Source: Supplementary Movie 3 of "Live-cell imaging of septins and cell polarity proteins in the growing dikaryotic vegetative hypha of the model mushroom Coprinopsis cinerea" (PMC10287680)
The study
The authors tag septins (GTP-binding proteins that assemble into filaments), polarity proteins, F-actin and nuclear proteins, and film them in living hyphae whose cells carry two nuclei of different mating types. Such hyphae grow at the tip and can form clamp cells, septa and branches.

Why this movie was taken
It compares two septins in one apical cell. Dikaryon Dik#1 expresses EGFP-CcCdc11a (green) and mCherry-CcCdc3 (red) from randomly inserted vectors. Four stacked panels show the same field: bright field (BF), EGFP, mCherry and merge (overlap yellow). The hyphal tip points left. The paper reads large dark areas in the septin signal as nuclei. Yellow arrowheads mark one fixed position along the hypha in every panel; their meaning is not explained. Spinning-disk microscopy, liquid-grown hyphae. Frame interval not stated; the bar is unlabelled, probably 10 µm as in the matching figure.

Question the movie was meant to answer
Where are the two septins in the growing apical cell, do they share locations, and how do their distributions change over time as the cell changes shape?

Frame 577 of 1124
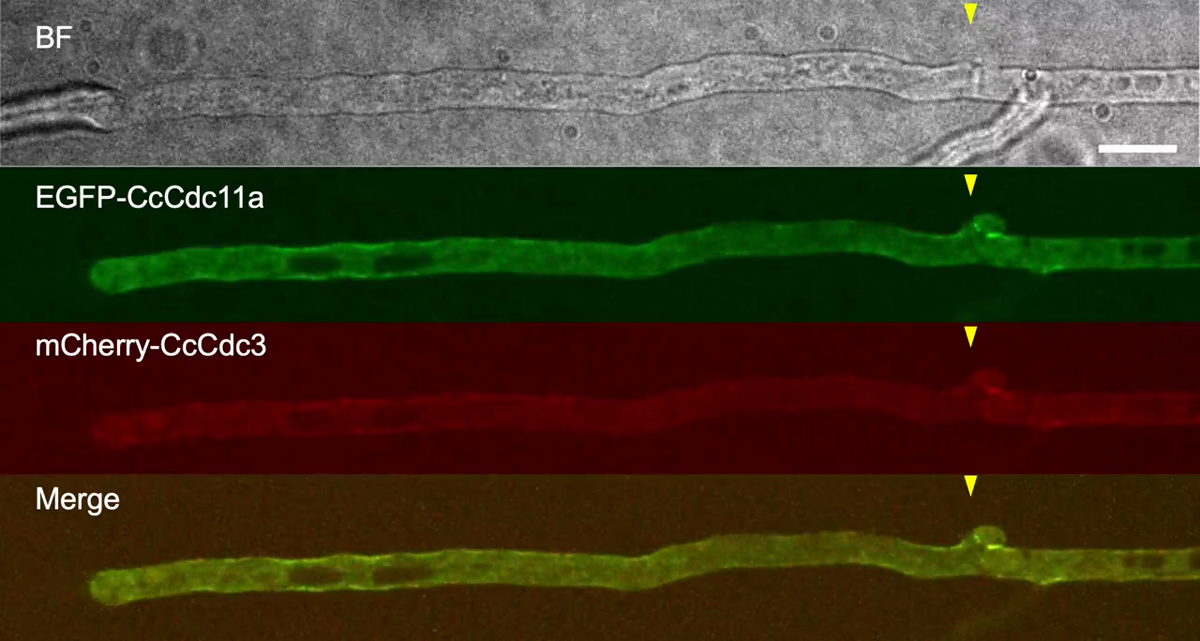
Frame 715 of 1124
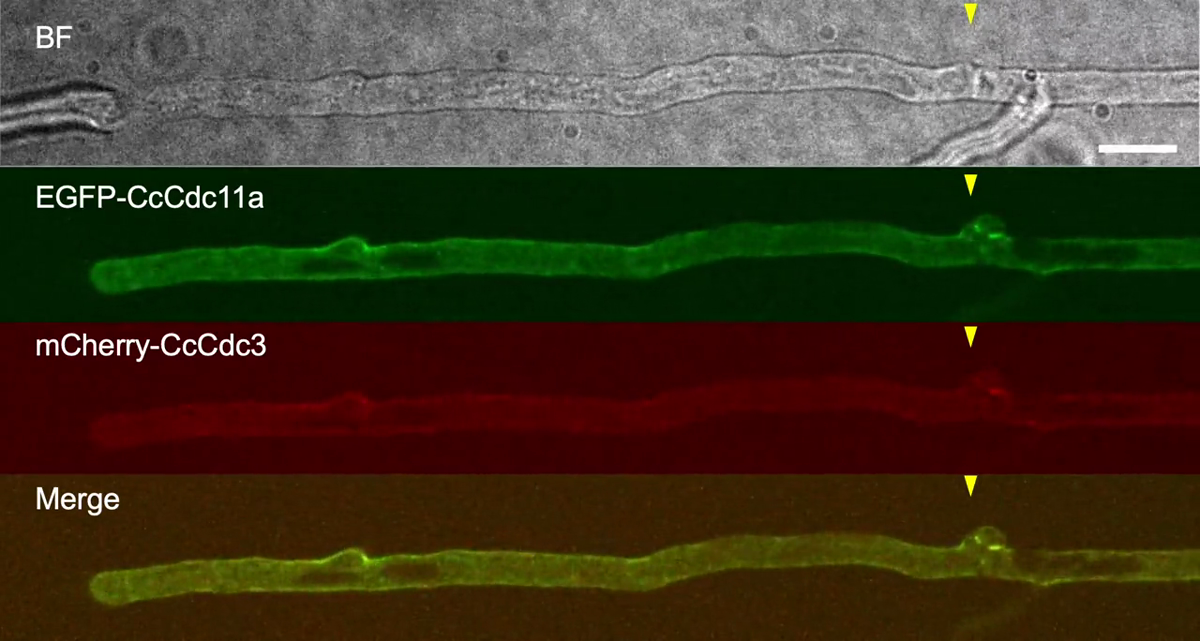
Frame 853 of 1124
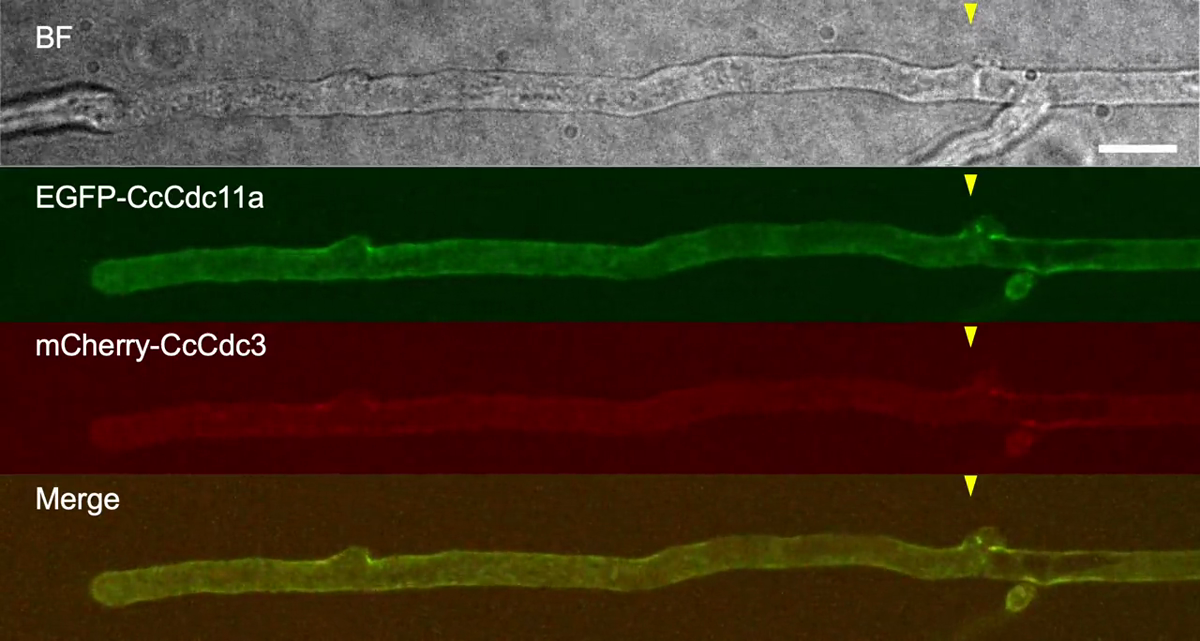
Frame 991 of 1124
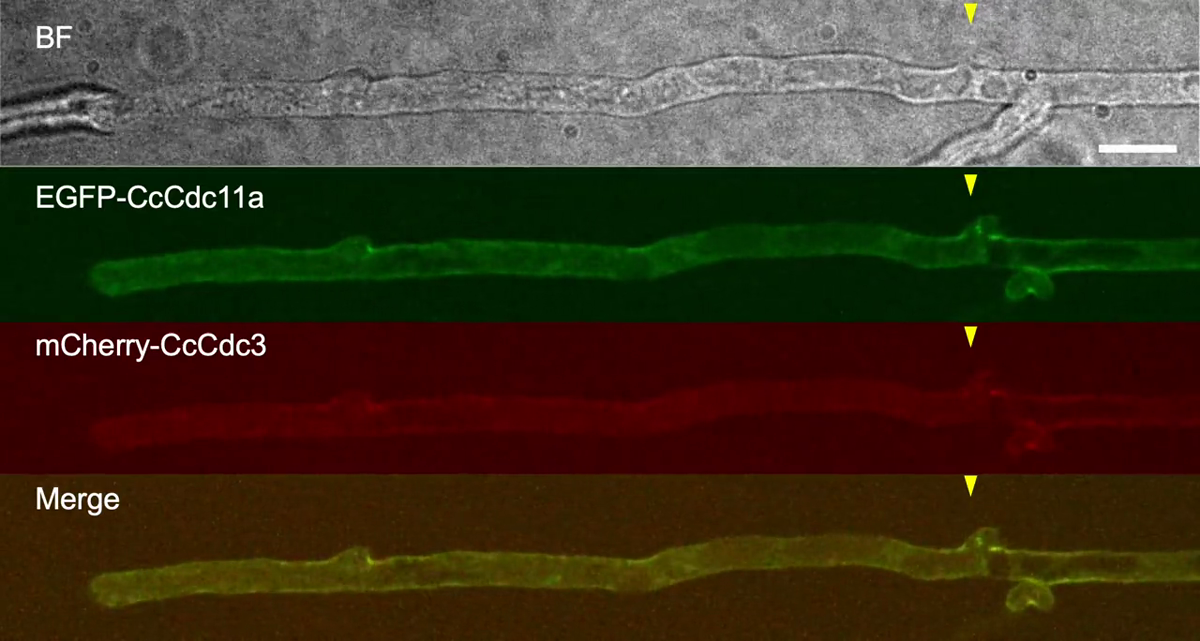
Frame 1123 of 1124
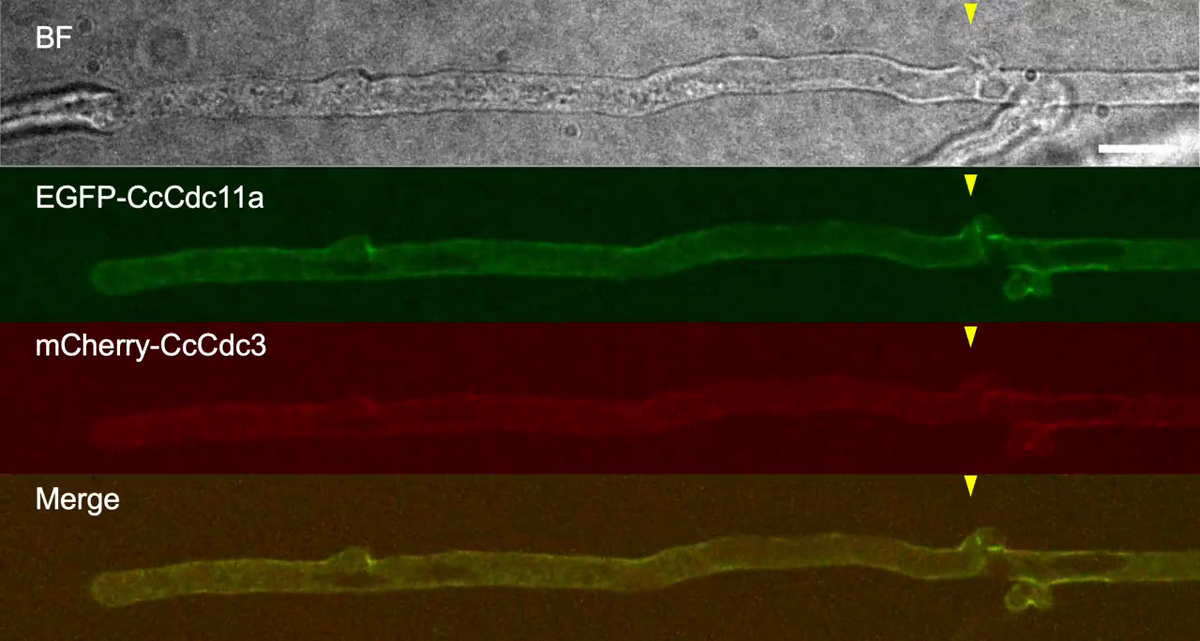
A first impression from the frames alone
Second clamp primordium stalls for about 1.5 h while CcCdc11a stays at its concave rear corner. The first clamp went from cone to hook in about 8 min. The second rises as a low bulge, steepens at its rear side and then does not measurably grow, hook, form septal bands or send out compact daughter nuclei. CcCdc11a nevertheless holds the rear corner to the end. Septin patterning and bulging therefore seem separable from hook growth. Septin preference for curved membrane is known elsewhere; a checkpoint that holds the clamp until nuclei enter mitosis is my inference. Light damage or ageing of the preparation could also stop it.

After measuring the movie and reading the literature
A second clamp bump starts, then stops growing
In one mushroom hypha filmed for four hours, the second side-bump for cell division rose slowly, stopped at about half the height of the first and kept a septin at its rear corner for at least 79 minutes; the cause was not tested, but the preparation running down late in filming is the simplest guess.

The tests that would give a cause (low light, a nuclear or mitotic marker, a z-stack, septin exchange) cannot be run on these movies, and the one comparable hypha elsewhere did not stall. What follows is one cell.

A dikaryotic mushroom hypha makes a clamp, a backward-growing side hook, each time its two nuclei divide together. In this film the first clamp does so normally. A second bump appears about 78 µm nearer the tip, and the first reader said that it stalls while septin stays in its rear corner.

The stall is seen, in 1 of 1 second bulge. The title card gives a 20 s interval and 4 h in total, so the stated 1.5 h is about 110 min. With one contour measure, the first clamp rises at 12.8 µm/h and hooks within about 9 min. The second rises at 2.2 µm/h, reaches 1.2 µm by about frame 765, then stays there for 79 min within baseline drift. Bright field agrees. The bump has clamp-like geometry, between paired nuclear dark areas and steeper at the rear. CcCdc11a at that corner stays 3 to 4 times cytoplasm, ordinary wall near 1.5, despite about 50% signal loss. CcCdc3 is only weakly raised, and partly so before the bulge. No septal spots or small fast daughter nuclei follow, although the same kymograph shows them after the first division.

The cause is untested. A separate bulb beside the first clamp also stops enlarging and keeps septin at its notch, and vacuole-like areas spread behind the first clamp. General run-down is the simplest account. Against it, the bulb grew for about 39 min after the bulge had stopped, and cell texture in bright field did not change. Tip entry into agarose is not enough, because Movie 13's second clamp completes in that state. The proposed mitotic gate is weakened: in 2 of 2 normal clamps examined the hook grows while the nuclear dark areas are still present. The areas beside the stalled bulge blur near frame 800, so failed mitosis or a focus change remains possible.

The separability claim is partly supported: in this cell septin patterning and bulging persisted without hook growth. But the source paper, the nearest opened, already places septins at curved bases of clamps and branches and attributes this to curvature sensing. Figs 1 and 4, the two showing this movie, include only the first clamp. Four searches found no stalled clamp described. What is new is one unreported arrested primordium, probably an ordinary late-film arrest.

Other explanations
1. Cell-specific hold: the clamp waits for mitotic entry, the first reader's checkpoint (about 0.15). For: no compact daughter nuclei or septal spots, and the neighbouring bulb grew later. Against: in 2 of 2 normal clamps examined (the first clamp here; Movie 13's second clamp) the hook grows while the nuclear dark areas are still present, so hook growth does not normally wait for that change. Needed test, mitotic block with a nuclear marker, not available. Dark areas fade at about frame 800, so failed or abnormal mitosis is not excluded.
2. Just a slow second clamp (about 0.1). Movie 13's second clamp took about 30 min from bulge to loss of nuclear dark areas and about 45 min to a ring (about 13 s per frame). Against: zero slope for the last 60 min.
3. Consequence of the tip entering agarose (about 0.1). From frame 155 the tip leaves the plane and bright field shows it growing on with thick dark edges; Movie 13's card calls the same look burrowing into the pad. Against: Movie 13's clamp completed in that state. In Movie 3 the entry is my inference by resemblance.
4. Hook grew out of focus, or a threshold artefact (about 0.1). Against: the rear corner is sharp in bright field and EGFP to the end, and the same measure detects the first clamp. The needed z-stack does not exist, and the nuclear areas do blur after frame 800, so not excluded.

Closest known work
PMC10287680 (the only paper opened; the source, and the nearest). Same: septins at the concave base of clamp and branch; assembly and bulge before mitosis; curvature sensing as the reason. What is left as new: one unreported primordium that stops at the bulge stage and keeps corner septin for at least 79 min. 
Not opened, seen only as search extracts: 
PMC6345803: yeast septin filaments arrange on specific micrometre curvatures in vitro. Same principle; no hyphae. 
PMC12173370: review noting septins at the base of hyphal branches. Same location; not clamps. 
PMC10671879: nuclear imaging in mating Schizophyllum commune hyphae. The extract does not mention stalled clamps. 
PMC4573213: Atr1/Chk1 G2 arrest in the Ustilago infective hypha. A lead for a checkpoint idea; different fungus, no clamp measurement. 
Four searches returned no paper on a stalled clamp primordium with persistent septins; a limited search.

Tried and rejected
Bleaching as the cause of the apparent corner enrichment: rejected, the ratio to cytoplasm stays near 3.1-4.1 from frame 717 on while ordinary wall stays 1.4-1.65. Drift: heights are corrected for adjacent wall and the flat baseline (450-580) gives 0.06±0.06 µm. Frozen or repeated frames: about 15% of sampled steps are duplicates spread through the whole film, as expected from 20 to 30 frames/s conversion, not a freeze at the end. Bright-field granularity as a stress readout: inner texture flat, so it gives no support to run-down. Several crops cut off the hypha and were not used for shape. Apparent stopping of the apical tip: not a stop, the tip leaves the plane.

